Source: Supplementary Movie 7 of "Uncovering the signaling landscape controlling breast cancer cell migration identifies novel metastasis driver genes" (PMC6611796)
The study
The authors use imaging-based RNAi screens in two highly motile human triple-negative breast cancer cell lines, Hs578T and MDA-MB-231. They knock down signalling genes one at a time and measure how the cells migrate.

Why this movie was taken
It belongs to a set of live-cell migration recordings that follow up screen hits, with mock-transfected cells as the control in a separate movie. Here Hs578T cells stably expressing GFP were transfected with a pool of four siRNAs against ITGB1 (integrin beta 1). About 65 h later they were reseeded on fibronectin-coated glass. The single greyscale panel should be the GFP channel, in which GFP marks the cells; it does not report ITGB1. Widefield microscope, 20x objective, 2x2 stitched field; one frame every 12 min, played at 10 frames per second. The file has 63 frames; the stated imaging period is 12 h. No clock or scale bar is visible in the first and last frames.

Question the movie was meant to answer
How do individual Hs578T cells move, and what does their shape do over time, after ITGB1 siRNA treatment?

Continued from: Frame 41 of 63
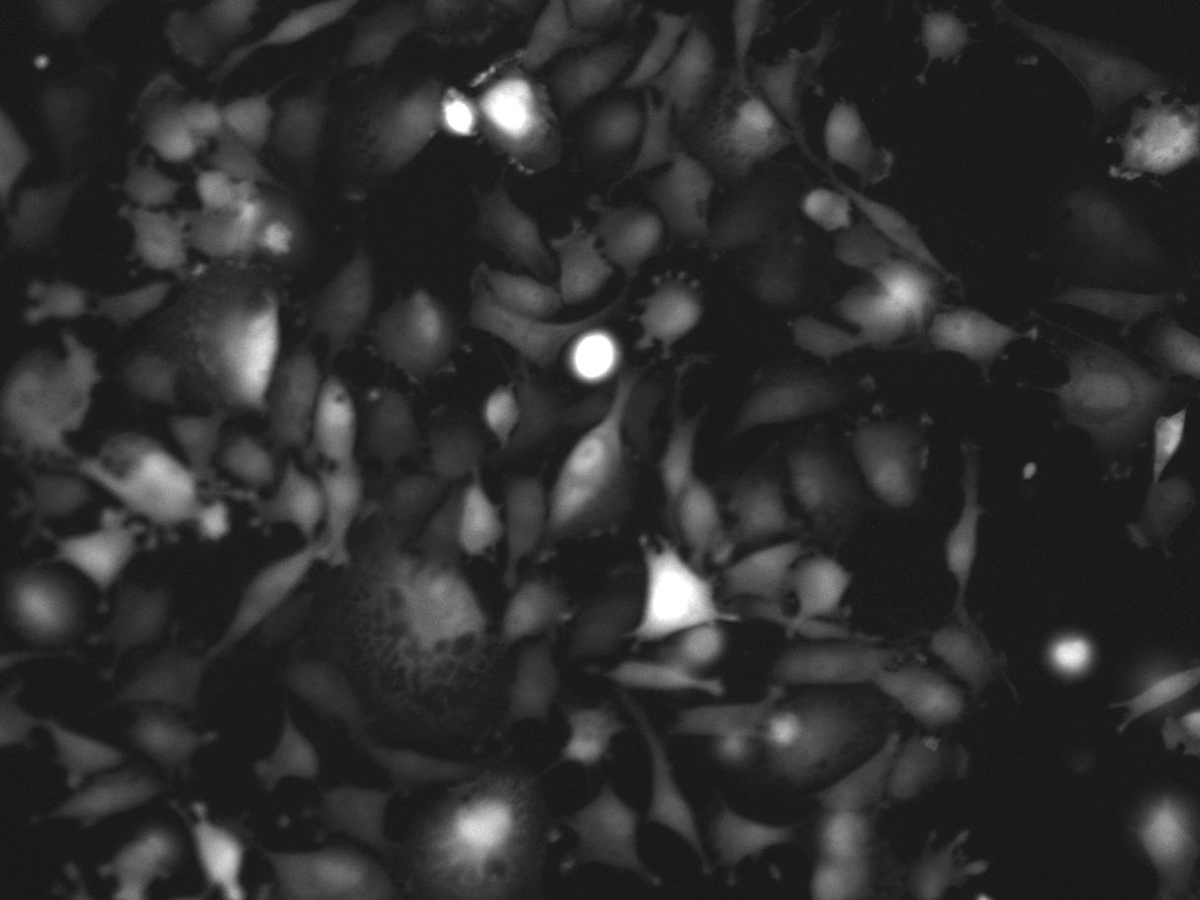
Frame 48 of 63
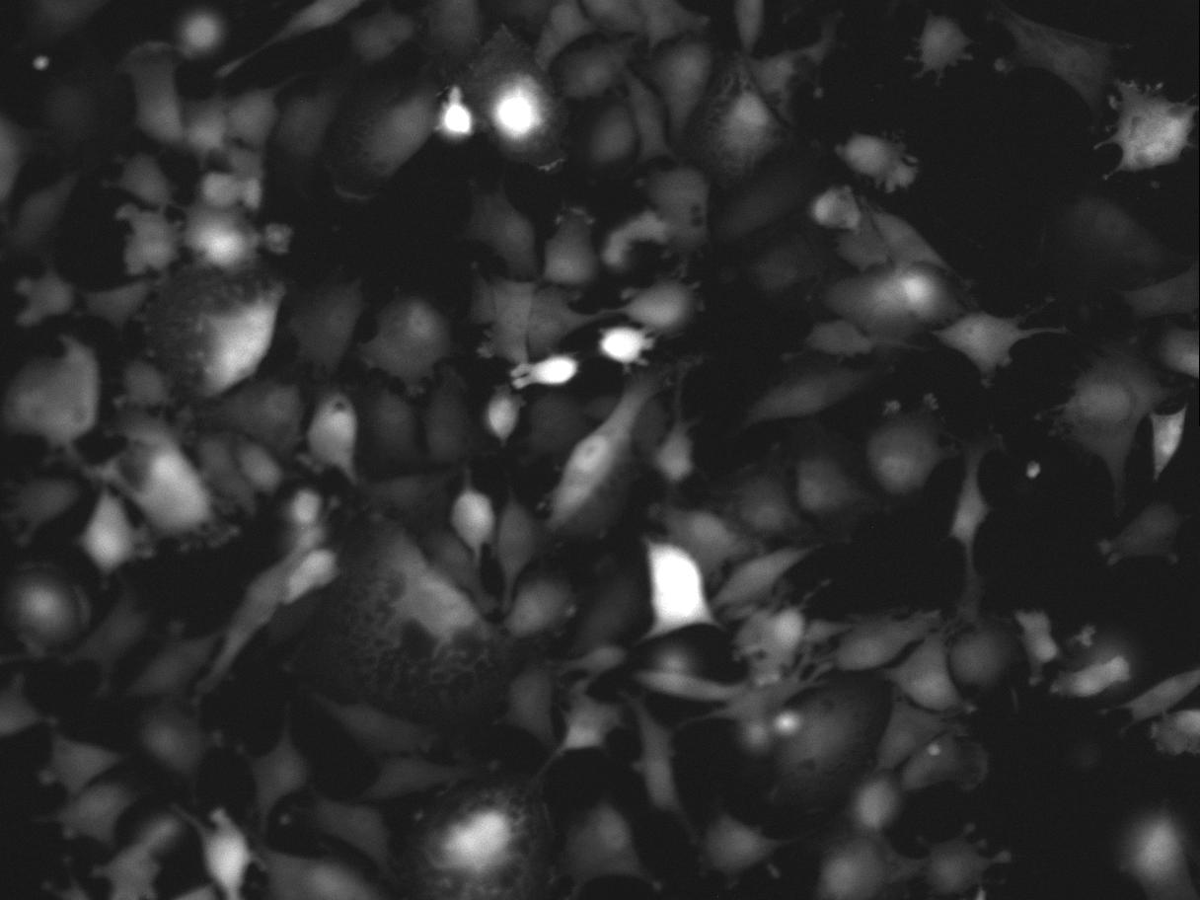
Both recently rounded cells now divide, so rounding was mitotic in each. The bright ball near the centre elongates, then splits into two blebbing bodies within about 24 min. These separate and push knobby protrusions outward from their far ends, showing polarised re-attachment despite the ITGB1 siRNA. The right-hand cell breaks into irregular lobes within 12 min and ends as two neighbouring spreading bodies, which makes division more likely than the detachment I had kept open.

Two more cells round. The one above the centre becomes a crescent-shaped, lobed form in the last 12 min, and the one beside the upper margin of the largest giant just loses its roundness; both may be dividing. The upper-left lobes instead gather into one large body with a bright centre, beside a small spiky fragment. That weakens my division reading and favours failed cytokinesis, with death still possible.

The triangular cell withdraws a basal corner and widens its former apex into a block, still with little travel. Its residual grip sites probably turn over, redirecting tension without driving sustained advance.

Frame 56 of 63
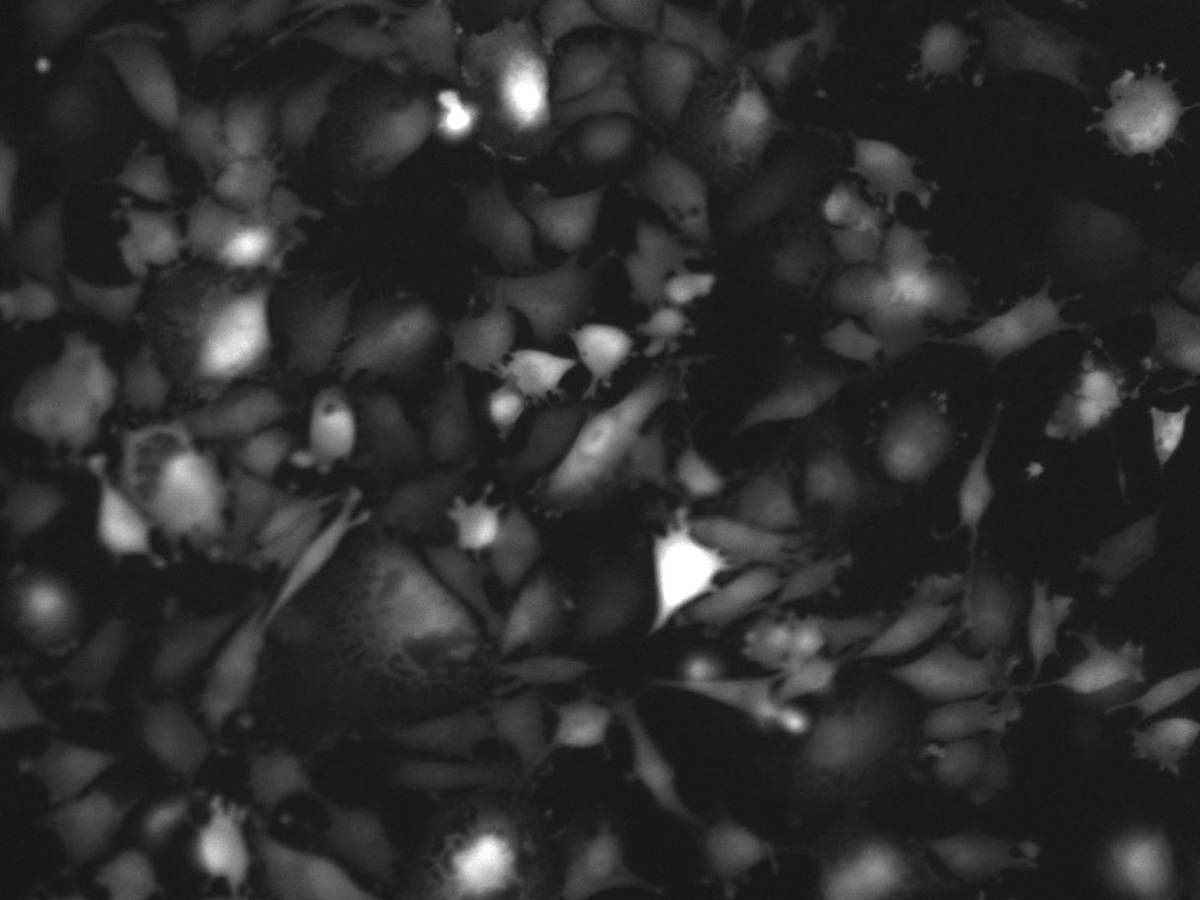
Mitosis again causes the fastest shape changes, and this time I can follow what comes after it. The two daughters of the bright central cell flatten from blebbing bodies into angular, spiky-edged cells within about 90 min. They stay close together, so residual integrins, perhaps alpha-v, probably support re-spreading without rapid dispersal.

Three more cells round up. One beside those daughters becomes a ball, then splits into two bodies about 36 min later. One below centre rounds, then breaks into irregular lobes, probably dividing. A broad, spiky cell near the right edge contracts into a ball, leaving a thin strand that is probably a retraction fibre, and has just become lobed; this could be cytokinesis.

The bright triangular cell withdraws its lower right corner, pushes spikes from its top and right side, and keeps a pointed lower end, so it changes its grip sites but moves only slightly, by about a quarter of its length back from the neighbours it had met. A pear-shaped cell above the largest giant sends up short fingers, then ends as a compact, brighter star. It could be losing a short-lived front or starting to round for division. The upper-left body that had gathered from lobes keeps one bright centre and regains a thin fringe, so it has survived, probably after incomplete division.

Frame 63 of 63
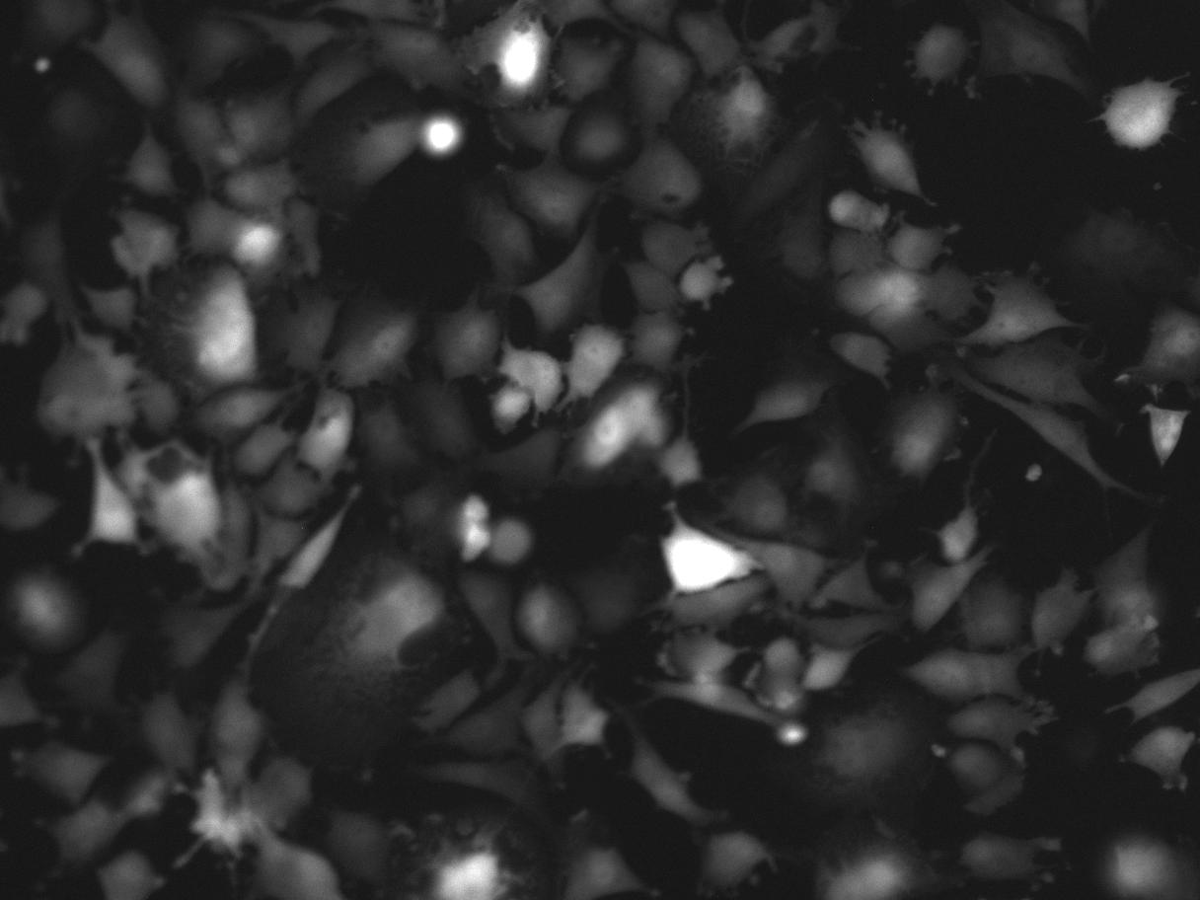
These cells end the film still dividing and still able to spread, but converting little of their shape change into travel. The star above the largest giant was entering mitosis: it rounds, stays a ball for about 36–50 min, then splits into two lobes. A spiky cell near the lower left rounds and breaks into lobes within about 24 min. The lobed cell near the right edge resolves into two daughters, one broad and one drawn into a long spindle. The spindle's tail reaches the end of the strand its mother had left, so it probably re-spread along that retraction fibre. Fast elongation therefore remains possible where old attachments persist.

The bright triangular cell withdraws its lower point, extends a corner to the right and shifts only about a quarter of its length. A right-hand spindle pulls in its upper taper, leaving a strand, and gains perhaps half its length.

The bright lobed cell beside the giant near the top becomes a smooth ball, with mitosis or detachment unresolved. Weak, short-lived adhesion fits this behaviour. Mock-transfected Hs578T cells at the same scale and frame interval travel about two and a half times farther in two hours, so the short steps fit an effect of the siRNA. Knockdown and adhesion strength are not shown.

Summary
Hs578T cells crawl by pushing out actin protrusions, gripping fibronectin through integrins, pulling with actomyosin and freeing the rear. After ITGB1 siRNA, these cells still attach, spread and pull, but much of their shape change yields little travel. In the first hour, edges ruffle and spike while many cells shift less than their own length. The bright club-shaped cell shows the whole cycle: it builds a broad front, stretches its rear into a taper by about 3.4 h and releases it by 4.0–4.2 h. Release brings its fastest step, about two thirds of a body length in 48 min, and by 5.2 h it has moved about 1.7 body lengths in all. From about 6.4 h it stays nearly in place as a bright, angular cell, exchanging corners and drifting back by about half its length before the end at about 12.4 h. The bright central spindle draws in its rear without matching advance at 5.2–6.4 h, rounds at about 7.4 h, divides at about 8.6 h, and its daughters re-spread. Divisions recur throughout. Probably residual beta 1 or alpha-v integrins provide the remaining grip.

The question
Individual cells move in short, interrupted steps, and many stay near where they started, although a few travel several body lengths. Their shapes are unstable: spindles, spiky polygons and short knobby fronts interconvert within tens of minutes, with occasional long tails and thin strands after retraction. Frames 18–27 show polarisation, rear release and a rapid step; frames 27–33 show retraction without matching advance; frames 48–63 show a cell reshaping almost in place. In the paper's mock movie, at the same scale and frame interval, cells are broader and smoother-edged and move about two and a half times farther in two hours (median net displacement about 17–19 versus 42–52 pixels by automatic tracking). The tracked cell count differs by less than a third between movies and changes little here, so crowding is an unlikely main cause. Mitotic rounding causes some of the largest shape changes and should be separated from migration. One field per condition cannot prove that ITGB1 loss is responsible: that needs replicate fields, knockdown confirmation and rescue.

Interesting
1. Rounding before division varies: several cells split within about 24–60 min, but one near the centre stayed round for over two hours before dividing at about frame 20, and a large upper-left cell stayed round for nearly two. Reduced adhesion might delay spindle orientation or anaphase. I am confident of the delay in these cells, unsure of its cause. Test with histone and tubulin markers in control, knockdown and siRNA-resistant ITGB1 rescue cells.

2. The bright angular cell (frames 33–63) has concave sides between sharp corners, as if tension were held by a few adhesions that block one another's progress. It stops where it meets neighbours and later backs away from them, so contact is an alternative. Moderate confidence. Test with paxillin imaging, traction microscopy, isolated cells and alpha-v inhibition.

3. Failed cytokinesis may add to the large cells. The upper-left cell that rounded (frames 31–39) broke into lobes, then became one spread body with a single bright centre and a small fragment, instead of two like-sized daughters. Integrin beta 1 siRNA left about a quarter of human dermal fibroblasts binucleate in other work (PMC4571092). Giant cells also occur in the mock movie, so they are partly normal for this line. Low confidence. Count nuclei and DNA content in both conditions, and trace their origin from transfection onward.

